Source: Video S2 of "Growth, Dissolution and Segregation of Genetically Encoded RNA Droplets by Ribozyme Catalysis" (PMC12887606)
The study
The authors make cell-free, membraneless droplets from four-arm RNA nanostars, transcribed from a DNA template and held together by sequence-specific kissing loops. They build target sites for ribozymes (catalytic RNAs) into the nanostars and test how ribozymes affect droplet behaviour. Single droplets are trapped in light-polymerised hydrogel cages with small inlets, so reagents can be flushed in while a droplet is followed.

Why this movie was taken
It follows a caged droplet of DrA-HHRz, a nanostar carrying an unpaired 15-nt target site for a minimal trans-acting hammerhead ribozyme, after that ribozyme is added. Single panel, confocal fluorescence overlaid on brightfield. Red: nanostar RNA, through its malachite green aptamer binding malachite green dye (excitation 640 nm). Grey: brightfield, showing the rectangular hydrogel cage. Parts of other red droplets lie outside the cage at the top and bottom edges. One frame every 30 s for 47 min; clock at top left (h:min:s). Scale bar 50 µm.

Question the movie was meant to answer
Does the droplet's size, shape or fluorescence change after the ribozyme is added, and if so, when and how?

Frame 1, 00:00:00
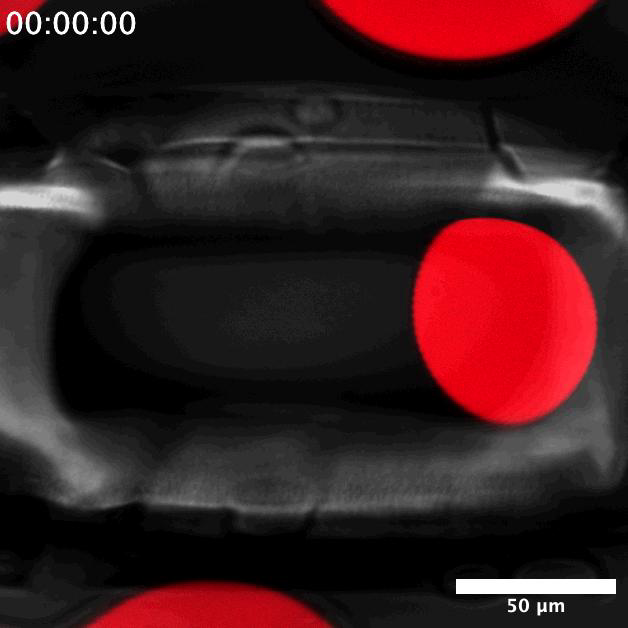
The droplet is a condensate of RNA alone: four-arm nanostars whose arm-end loops pair with complementary loops on neighbouring stars. Each kissing interaction is weak enough to break and reform, so the network can hold together yet flow like a liquid. Every nanostar here also carries an unpaired 15-nt site that a trans-acting hammerhead ribozyme can base-pair with and, with Mg²⁺, cut. The experiment asks whether ribozymes entering through the cage inlets can penetrate this mesh and whether binding or cutting weakens it. If cleavage removes arms, stars lose valence and the droplet could loosen, swell or dissolve; binding alone might also change the network.

At the start the network is intact. The caged droplet, roughly 57 by 64 µm, has a smooth, sharp boundary and no large cavities, and malachite green bound to its folded aptamer fills it throughout, while the surrounding solution shows almost no signal, so nearly all detectable nanostar RNA is condensed. Faint interior shading probably comes from the overlaid brightfield. The droplet sits at one end of the cage and is slightly out of round, perhaps from wall contact or slow relaxation of a viscous liquid. No ribozyme effect can be judged yet.

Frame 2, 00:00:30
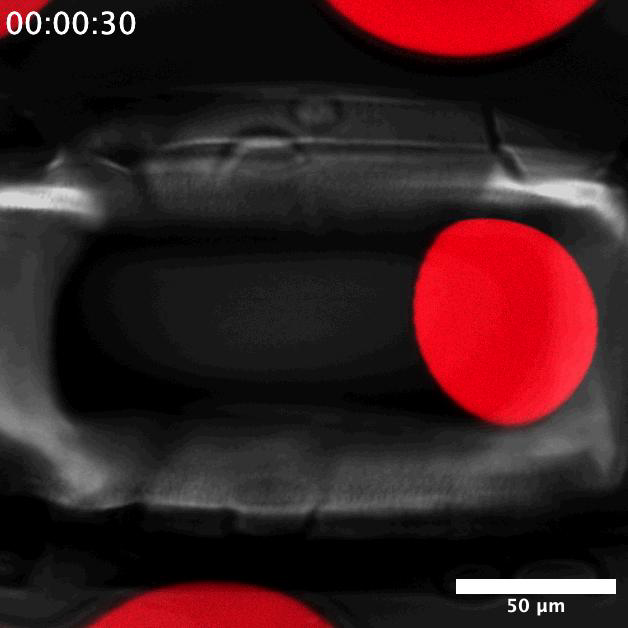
The nanostar network holds unchanged over these first 30 s. The caged droplet keeps its size, its slightly out-of-round outline and its sharp boundary to within measurement error. Malachite green signal still fills it evenly, with no dim rim, cavities or RNA haze in the surrounding solution. Kissing loops are therefore still holding nearly all the detectable stars together, and any ribozyme that has arrived has not yet cut or bound enough of them to loosen the network visibly.

This does not show that the ribozyme is inactive. It must first pass the cage inlets and then diffuse into a dense RNA mesh tens of micrometres across, which probably takes minutes, and the unlabelled ribozyme cannot be seen here. The persistent asymmetry also shows that the droplet is not rounding up noticeably on this timescale, consistent with either high viscosity or contact with the cage wall.

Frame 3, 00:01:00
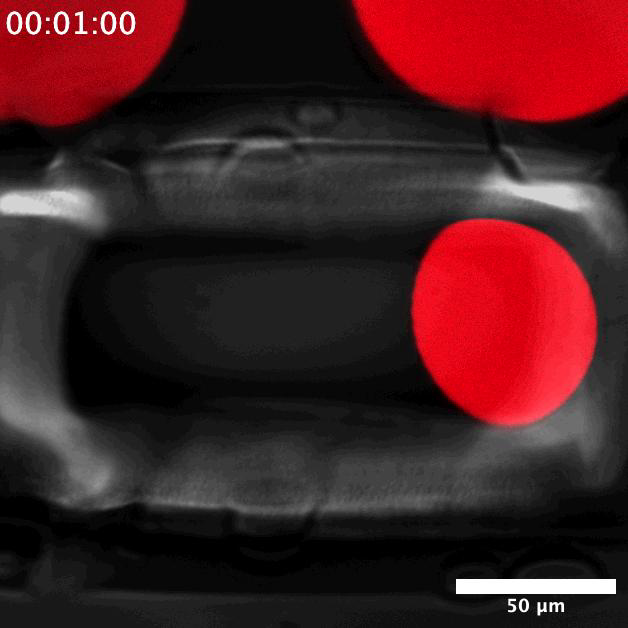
The uncaged droplets are being carried along by the surrounding fluid while the caged one stays put. The two above the cage have drifted toward it, one by roughly 30 µm in 30 s, and the one below has left the field. This shared direction points to bulk flow, probably stirred up by the reagent addition, and the larger areas of the upper droplets now in view are not evidence of swelling. Their visible edges remain smooth, so their RNA networks move as coherent bodies.

The caged droplet keeps its size, outline and sharp boundary to within about 1 µm, with no malachite green haze around it. Its kissing-loop network therefore still shows no loosening from binding or cleavage. Its interior shading has shifted along with the cage's brightfield pattern, which supports the earlier optical explanation over a change in RNA density. The flow could help deliver ribozyme to the inlets, but its arrival cannot be seen.

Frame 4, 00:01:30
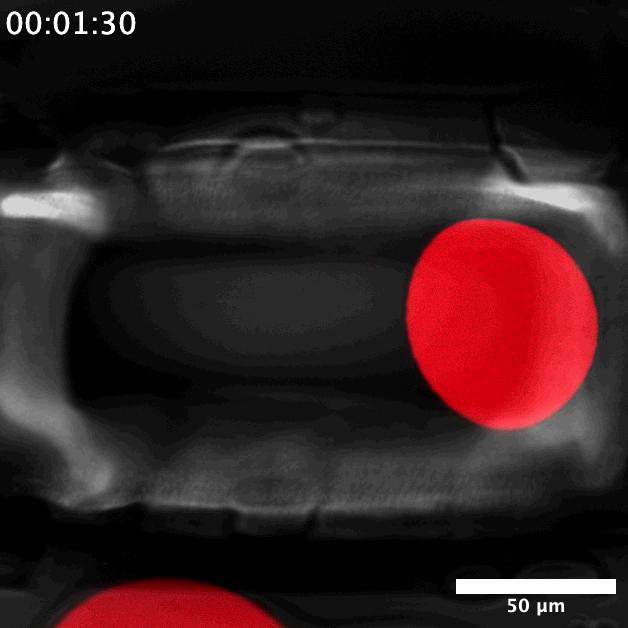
The caged droplet may be starting to loosen. Its section has grown for the first time, from about 58 to 60 µm across and 65 to 66 µm along its long axis, roughly 5% in area. Most of this comes from the side facing the open cage, which advanced nearly 2 µm, while the side near the end wall barely moved, as expected if the wall restrains it.

Malachite green signal has begun to fall as well, by about 7% in this step and 10% from the start, evenly across the droplet. Growth and dimming together are what water uptake would produce, because the same stars then fill more volume. Some pixels were near the top of the display range at first, so the true early fall may be larger; bleaching or dye loss could add to it.

If this is real swelling, ribozymes may have begun binding or cutting stars, letting the kissing-loop network take up water. A change in salt with the added solution could do the same, and slight flattening or a small shift in the optical section could mimic the growth, so one step is not proof. The boundary stays sharp, with no malachite green haze, so the stars are not visibly dispersing.

Outside, both upper droplets have left and one has appeared below, so the surrounding fluid is still moving; their identities cannot be matched across frames.

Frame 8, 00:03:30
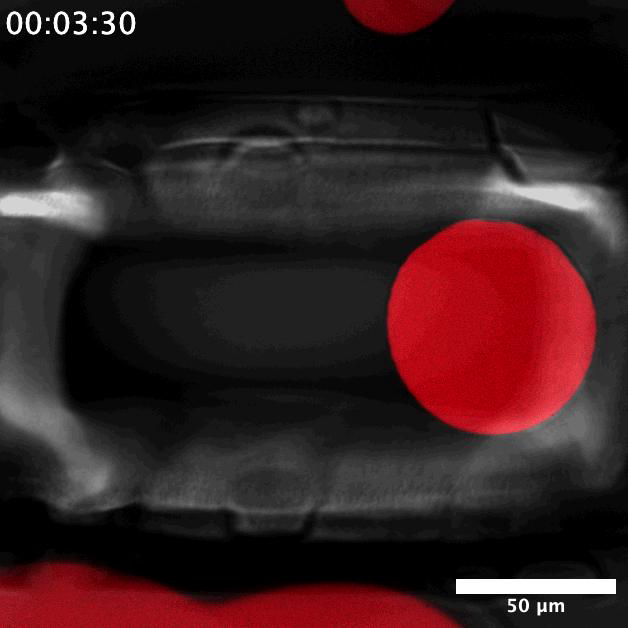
The caged droplet is swelling, which confirms the trend suspected at 01:30. Its network grew at every step, from about 60 to 65 µm across and 66 to 67 µm along the long axis, or roughly 11% more section area, mostly on the free side facing the open cage. It is now almost round, so the earlier asymmetry was not fixed. Probably the looser network flows more easily under surface tension, though uneven swelling against the wall could also even out the axes.

Malachite green fluorescence fell steadily over the same two minutes. Water uptake diluting the stars would do this, but bleaching or dye loss could contribute, since the uncaged droplets outside also dimmed.

The boundary remains sharp with no RNA haze, so enough kissing loops survive to hold the stars together. This suggests partial weakening by ribozyme binding or cleavage, which the movie cannot separate from each other or from a salt effect.

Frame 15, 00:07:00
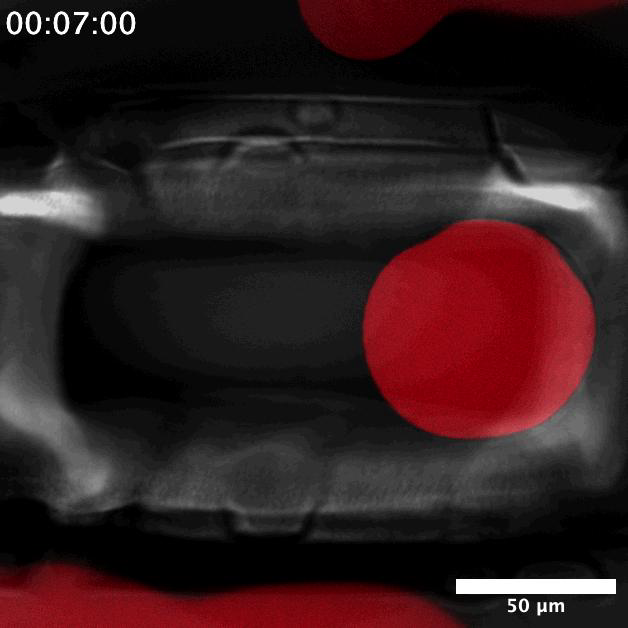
The caged droplet keeps swelling at a fairly steady rate, and the cage now shapes it. The RNA network widened from about 65 to 72 µm along the cage but only from 67 to 68 µm across it, roughly 13% more section area. Nearly all the gain came from the free side, which advanced about 2 µm per minute. A shallow concave shoulder deepened beside the long wall, and the side facing the end corner flattened. An unconstrained liquid would smooth out such a dent, so the network is probably pressing on hydrogel and yielding where there is room. This makes uneven swelling a better explanation of the near-round shape at 03:30 than surface-tension relaxation.

Malachite green signal falls by about a fifth. If the droplet swells in depth as it does in section, dilution by water uptake would account for most of this, with bleaching or dye loss adding a little. The dimming is no longer even: at 03:30 rim and centre matched, but now the outer few micrometres are about 5 to 10% dimmer than the core on both the free and wall sides. This could mean that the network loosens first where ribozyme arrives from the solution, although thinner edges in the optical section could look similar.

The sharp boundary and dark surroundings show that enough kissing loops persist to prevent visible dissolution, whether ribozymes are binding, cutting or both.

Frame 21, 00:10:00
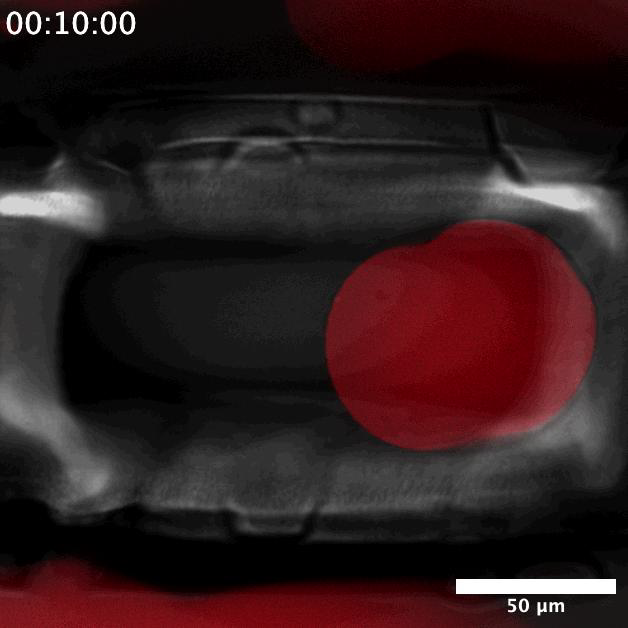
The caged droplet is now swelling faster. Its free side advanced about 12 µm in 3 min, from roughly 3 to 5 µm per minute, so the steady rate noted at 07:00 no longer holds. It reaches about 84 by 71 µm, some 20% more section area, and the concave shoulder has sharpened into a notch as the network bulges past the long wall. Ribozyme build-up could explain the acceleration, as could feedback in which lost kissing loops open the mesh to more ribozyme; both are guesses.

Malachite green signal falls by almost a third overall, and a graded outer zone has deepened: the rim is now about 20 to 25% dimmer than the core, and the gradient reaches more than 10 µm inward. It runs around the whole droplet, along the end wall as well as in the free lobe, so free expansion alone does not explain it. Stars near the surface may lose links first because ribozyme enters from outside, with the core lagging; water uptake starting at the rim, or a thinner edge within the optical section, could also contribute. A small dark spot in the free lobe, possibly a tiny cavity, moves outward with the expanding network.

The upper uncaged RNA dims by more than a third while its edge advances about 3 µm toward the cage and begins to blur, so it is probably loosening too, though drift or focus could add to this. The caged boundary stays sharp, so the droplet is weakened but still cohesive.

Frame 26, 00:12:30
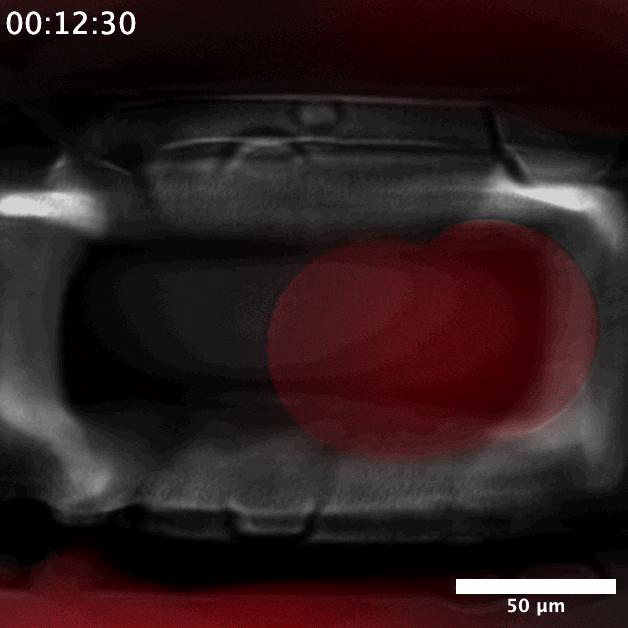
The loosened nanostar network is now expanding rapidly into the open cage while still holding together. Its free side advanced about 18 µm in 2.5 min, roughly 7 µm per minute, so the acceleration continues. The droplet reaches about 103 by 75 µm, with more than 25% extra section area. The notch beside the long wall stays put as the free lobe bulges past it, supporting a local obstruction or adhesion there. The flattened side facing the end corner rounds out, probably because the softer network deforms more easily.

Malachite green signal drops by about 40%, and the outer zone thins most: the rim is now about a third dimmer than the core, both in the free lobe and along the end wall. Water uptake, if the droplet expands in depth as well, accounts for most of this fall. The centre therefore remains the densest part of the network, as expected if loosening works inward from the surface, though edge thickness in the optical section could exaggerate it. Uncaged RNA below dims by less than a fifth, so bleaching or dye loss alone is a weaker explanation, although that RNA may differ in exposure to ribozyme.

The free lobe's edge is fainter and softer, and a very faint RNA haze now lies just ahead of it, the first sign that stars or clusters may be escaping. Enough kissing loops probably remain to keep a boundary, but the RNA density difference across it is shrinking. Continued ribozyme binding or cleavage could cause this; the frames cannot tell which. The small dark spot fades from view, so its nature remains unresolved.

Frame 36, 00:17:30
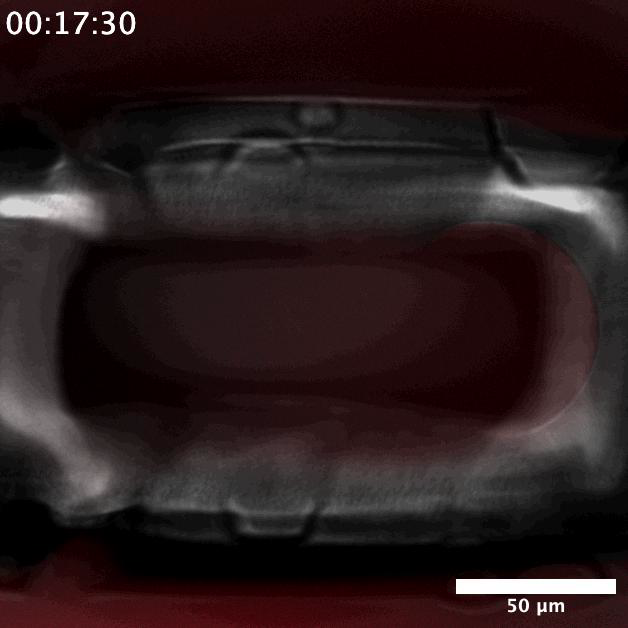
The nanostar network has lost its cohesion, and the droplet is dissolving into the cage. The free lobe still had an edge at 13:00, but by 13:30 it had blurred into a gradient. Malachite green-bound RNA then spread toward the far end, where signal rises at almost every step while the old droplet end fades. The levelling is gradual: at 16:00 the droplet's end is still about three to four times brighter than the far end, and at 17:30 still about twice as bright. The end-to-end difference shrinks by a factor of e in roughly 3 to 4 min, equivalent to diffusion at about 10 µm² per second over the cage length. That fits single stars or small clusters, perhaps with some still being released, so too few kissing loops probably remain to hold a condensed phase. Slow swelling followed by rapid loss of the boundary suggests a connectivity threshold, reached by ribozyme cleavage, binding or both; a salt effect is not excluded.

The curved edge at the end wall and the notch persist after dissolution, and the RNA signal stops abruptly at that curve, so they are probably hydrogel surfaces; their sharpness in earlier notes was therefore not good evidence of droplet cohesion.

Signal summed over the cage also falls, by more than a third during this dispersal. Some RNA may spread above or below the optical section or leave through the inlets, and dye loss or bleaching could contribute. Uncaged RNA below dims but stays brighter, so dissolution may be slower there.

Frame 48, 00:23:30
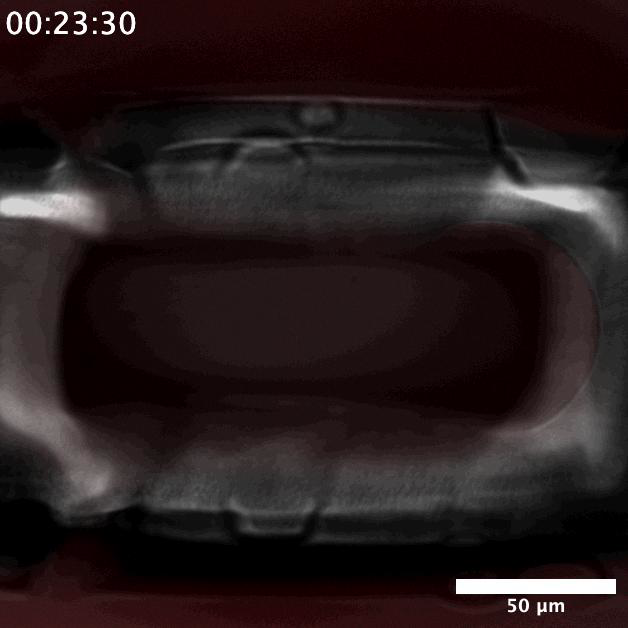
The dispersed nanostars finish evening out inside the cage. The droplet's old end, about twice as bright as the far end at 17:30, fades by roughly 40%, while the far end brightens slightly and then levels off, so the two differ by only about 10% by 23:30. Opposite changes at the two ends are the mark of RNA spreading along the cage. No droplets reform, so the RNA stays below what is needed to condense, as expected if stars have lost working arms or are too dilute.

The cage as a whole also loses about a quarter of its signal. Net outflow through the inlets is not an obvious cause, because the RNA signal in the solution above and below the cage is now higher than inside. Spread out of the optical section, bleaching or dye loss could explain it; a related study of these droplets added extra malachite green to offset bleaching during time-lapse imaging (PMC13680278). The uncaged RNA below the cage dims strongly, approaching the level above it, which changes little, so mixing there is likely as well.

The far end wall takes on a faint signal, hinting that RNA fragments or dye are entering the hydrogel.

The curved edge and notch stay in place while contrast across them fades, supporting the reading that they are hydrogel surfaces. Cleavage remains likely but unproven, since binding or salt could also keep stars dispersed.

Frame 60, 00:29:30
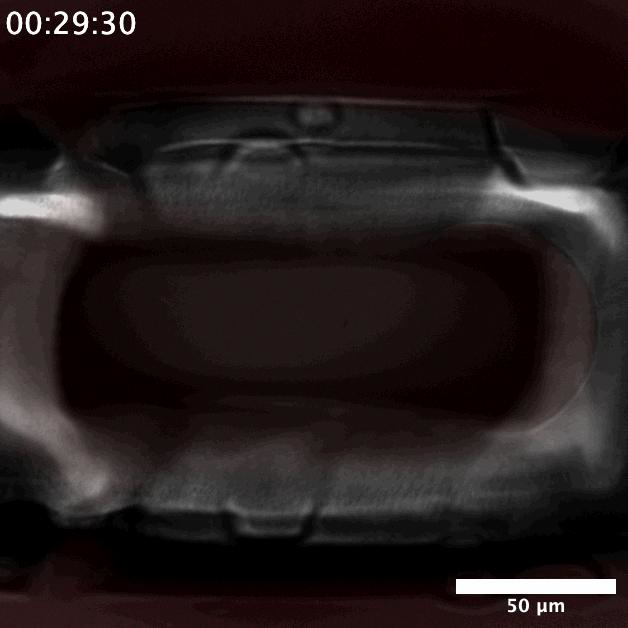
The dispersed nanostars are now even along the cage and only slowly dimming. Malachite green signal inside falls by about a tenth over these six minutes, far less than during dissolution, and no droplets or small RNA clusters reappear. Any remaining stars therefore stay below the concentration or working-arm number needed for kissing loops to rebuild a condensed phase. Cleavage would make that loss lasting, but dilution, bound ribozyme or altered salt could also prevent recondensation.

The clearest change is outside: RNA below the cage continues to dim until it is about as faint as the level above. This fits further mixing into the surrounding solution, with bleaching or dye loss possibly contributing. Both outside regions remain nearly twice as bright as the cage interior, so inside and outside have not equalised, and the slow fall inside need not mean that RNA is leaving. Exchange through the inlets may be slow, or the outside may still be fed by RNA from other dissolving droplets. The curved hydrogel edge and notch barely move, so the cage itself stays largely intact.

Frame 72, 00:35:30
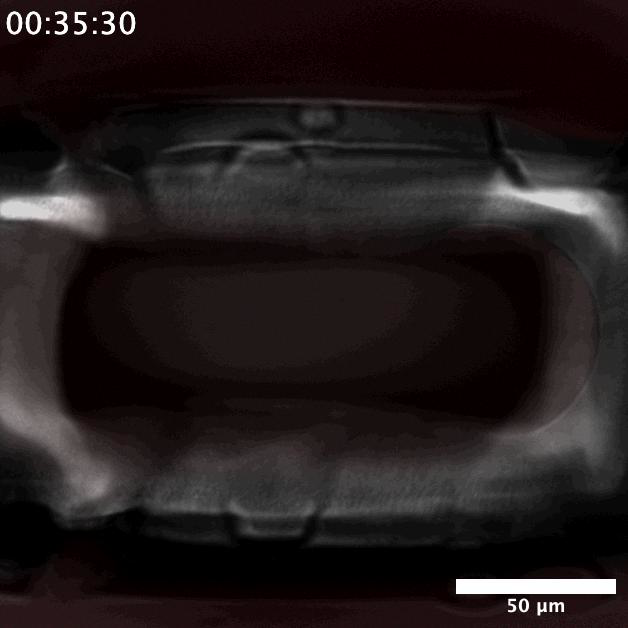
The dispersed nanostars remain dilute while their remaining signal fades a little further. Malachite green signal falls by roughly a quarter inside the cage and by somewhat less than a fifth in the solution above it. The steepest part inside comes around 32:00, but at such low levels steps can come from the compressed display. Inside stays evenly lit from end to end and about half as bright as outside, so exchange through the inlets has not evened out the difference. Dimming on both sides of the wall makes bleaching or dye loss more likely contributors than they were earlier, alongside slow mixing away from the imaged section.

No droplet or lasting RNA cluster reforms, about 20 min after cohesion was lost. Intact stars at high enough concentration should be able to rebuild kissing loops, so the network has either lost working arms, as ribozyme cleavage would cause, or been diluted too far. Bound ribozyme or altered salt also remains possible, and this movie cannot choose among them.

The faint signal inside is still above the level of the empty cage before dissolution, so some dye-bound RNA probably remains dispersed, though it is too weak to show how much of it is intact. The curved hydrogel edge and notch stay in place, so the cage remains intact.

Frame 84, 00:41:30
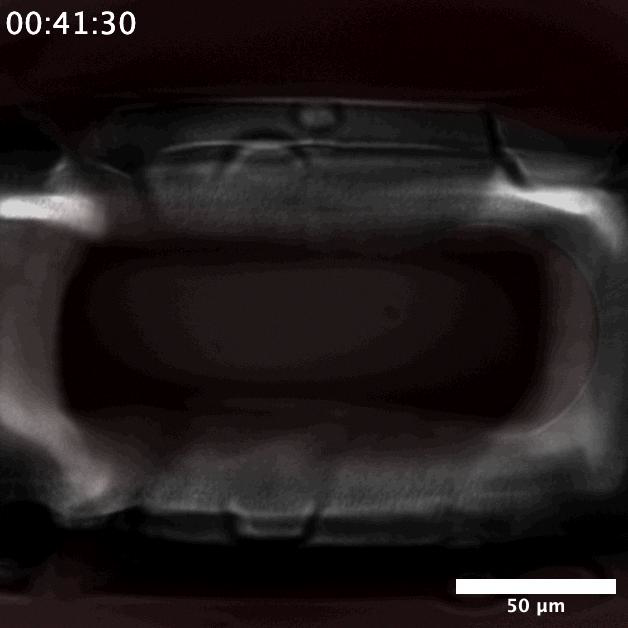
The dispersed nanostars stay dilute, with no visible change in their state over these six minutes. Malachite green signal inside the cage is flat to within the variation between neighbouring frames, while the solution above and below the cage continues to dim by about a tenth. The outside thus moves slowly toward the lower level inside, through further mixing, bleaching or dye loss.

No droplet reforms, about 25 min after the network dispersed. A few tiny dark specks drift in the cage without any malachite green excess, so they are not evidence of nanostars recondensing. The clearest one moves some 10 µm and looks larger by the end, which may reflect a change of focus. Their movement suggests that the interior is now freely fluid, with no gel-like RNA mesh to hold them.

The longer wait makes a brief disturbance of the network unlikely. It still fits lasting loss of arms by ribozyme cleavage, but dilution through the inlets, bound ribozyme or changed salt would also prevent recovery.

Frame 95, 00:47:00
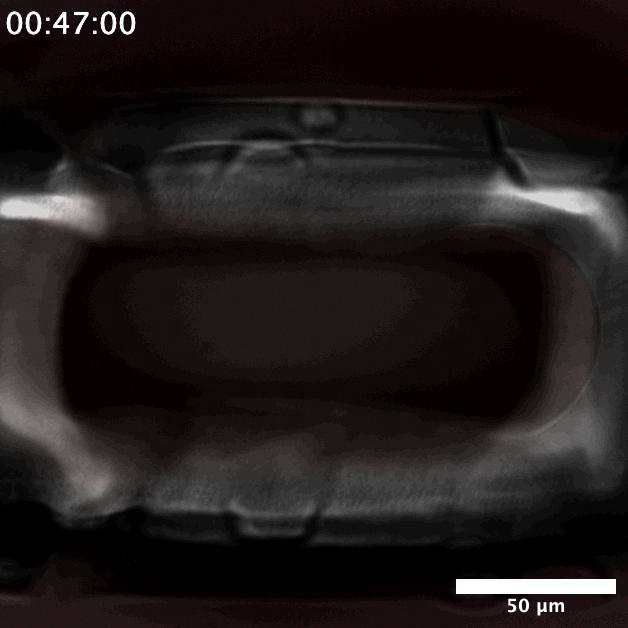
The dispersed nanostars stay dilute to the end of the movie, and nothing in their state visibly changes over these last 5.5 minutes. Malachite green signal inside the cage is nearly level, and outside it fades by about another tenth but still exceeds the interior. No condensed RNA reappears, and the few dark specks in the cage keep drifting without gaining signal.

About 30 min without recondensation, after roughly 12 min of swelling and a dispersal that took about 10 min to even out, shows that the network did not recover under these conditions. The order of events fits gradual loss of kissing-loop connections: the mesh first took up water while staying cohesive, then fell apart once too few links remained. Ribozyme cleavage at the 15-nt site is a likely cause, but this movie shows only the outcome. A ribozyme that binds without cutting, and a buffer-only addition, would be needed to separate cleavage from binding, salt change and dilution.

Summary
The droplet is a network of four-arm RNA nanostars joined by reversible kissing loops, with malachite green reporting the RNA. Each star carries a site that the added hammerhead ribozyme can bind and cut. For the first minute the caged network held its size, about 57 by 64 µm. From about 01:30 it swelled, mainly toward the open cage, and its fluorescence fell. Swelling in three dimensions would account for most of that fall up to 12:30, as expected if lost or weakened links let the mesh take up water. Expansion accelerated: the free side advanced roughly 2 µm per minute up to 07:00 but 7 µm per minute by 12:30, when the droplet measured about 103 by 75 µm and still had a boundary. From about 07:00 the rim was dimmer than the core, and this outer zone deepened. The boundary blurred by 13:30, and RNA then spread along the cage, still two times brighter at the old end at 17:30 and nearly even only by about 23:30. The dispersed RNA kept fading slowly, and nothing recondensed by 47:00. Ribozyme cleavage is the likely cause, but cleavage itself was not seen.

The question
Yes: size, shape and fluorescence all change, and the movie answers this clearly. Size is unchanged through 01:00; growth and a clear fall in signal begin by 01:30 and are unmistakable by 03:30. The outline becomes lopsided, with a notch by 07:00 to 10:00 and a large free lobe at 12:30. The droplet loses its boundary at about 13:30, and its RNA is evenly dispersed by about 23:30; there is no recovery by 47:00. The mechanism is only partly answered. In the paper's Supplementary Video 6, a caged droplet of two nanostar types with a linker also swells and dims after hammerhead ribozyme is added, but it segregates and stays condensed for hours. Adding ribozyme solution is therefore not enough to dissolve every droplet of this kind, if conditions were comparable. Cleavage, binding without cutting, and salt or dilution effects are still not separated here, and bleaching or dye loss may add to the dimming. Inactive-ribozyme and buffer-only controls are needed.

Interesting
First, the network swells while cohesive, accelerates, then loses its boundary within about a minute. This suggests a connectivity threshold, perhaps with feedback as a looser mesh admits more ribozyme. The sequence is clear; the cause is a guess. Varying ribozyme dose while measuring cleaved fraction and droplet mobility (FRAP) would test it.

Second, the droplet dims evenly at first, but by 10:00 its rim is 20 to 25% dimmer than its core and by 12:30 about a third dimmer, on the wall side as well as the free side. Loosening may therefore work inward from the surface as ribozyme enters. Large cavities never form, unlike the caged droplet treated with the other ribozyme (HPRz) in Supplementary Video 3, which shrinks around growing cavities over hours, and unlike DNA nanostar droplets cut by restriction enzymes, where trapped fragments swell vacuoles (PMC10275875). Perhaps fragments escape, or the whole mesh swells, before cavities can grow. Confidence is moderate for the gradient and low for the cause, because thinner edges in the optical section could exaggerate it. Labelled ribozyme and three-dimensional imaging of droplets of different sizes would test it.

Third, a curved edge matching the original droplet outline at the end wall, and the notch, outlast the RNA, and RNA signal stops abruptly at the curve. The hydrogel may have polymerised against the droplet and kept its imprint, steering swelling toward the open side. Confidence is moderate for a gel surface, lower for moulding. Three-dimensional imaging of labelled hydrogel, with droplets caged away from walls, would test it.

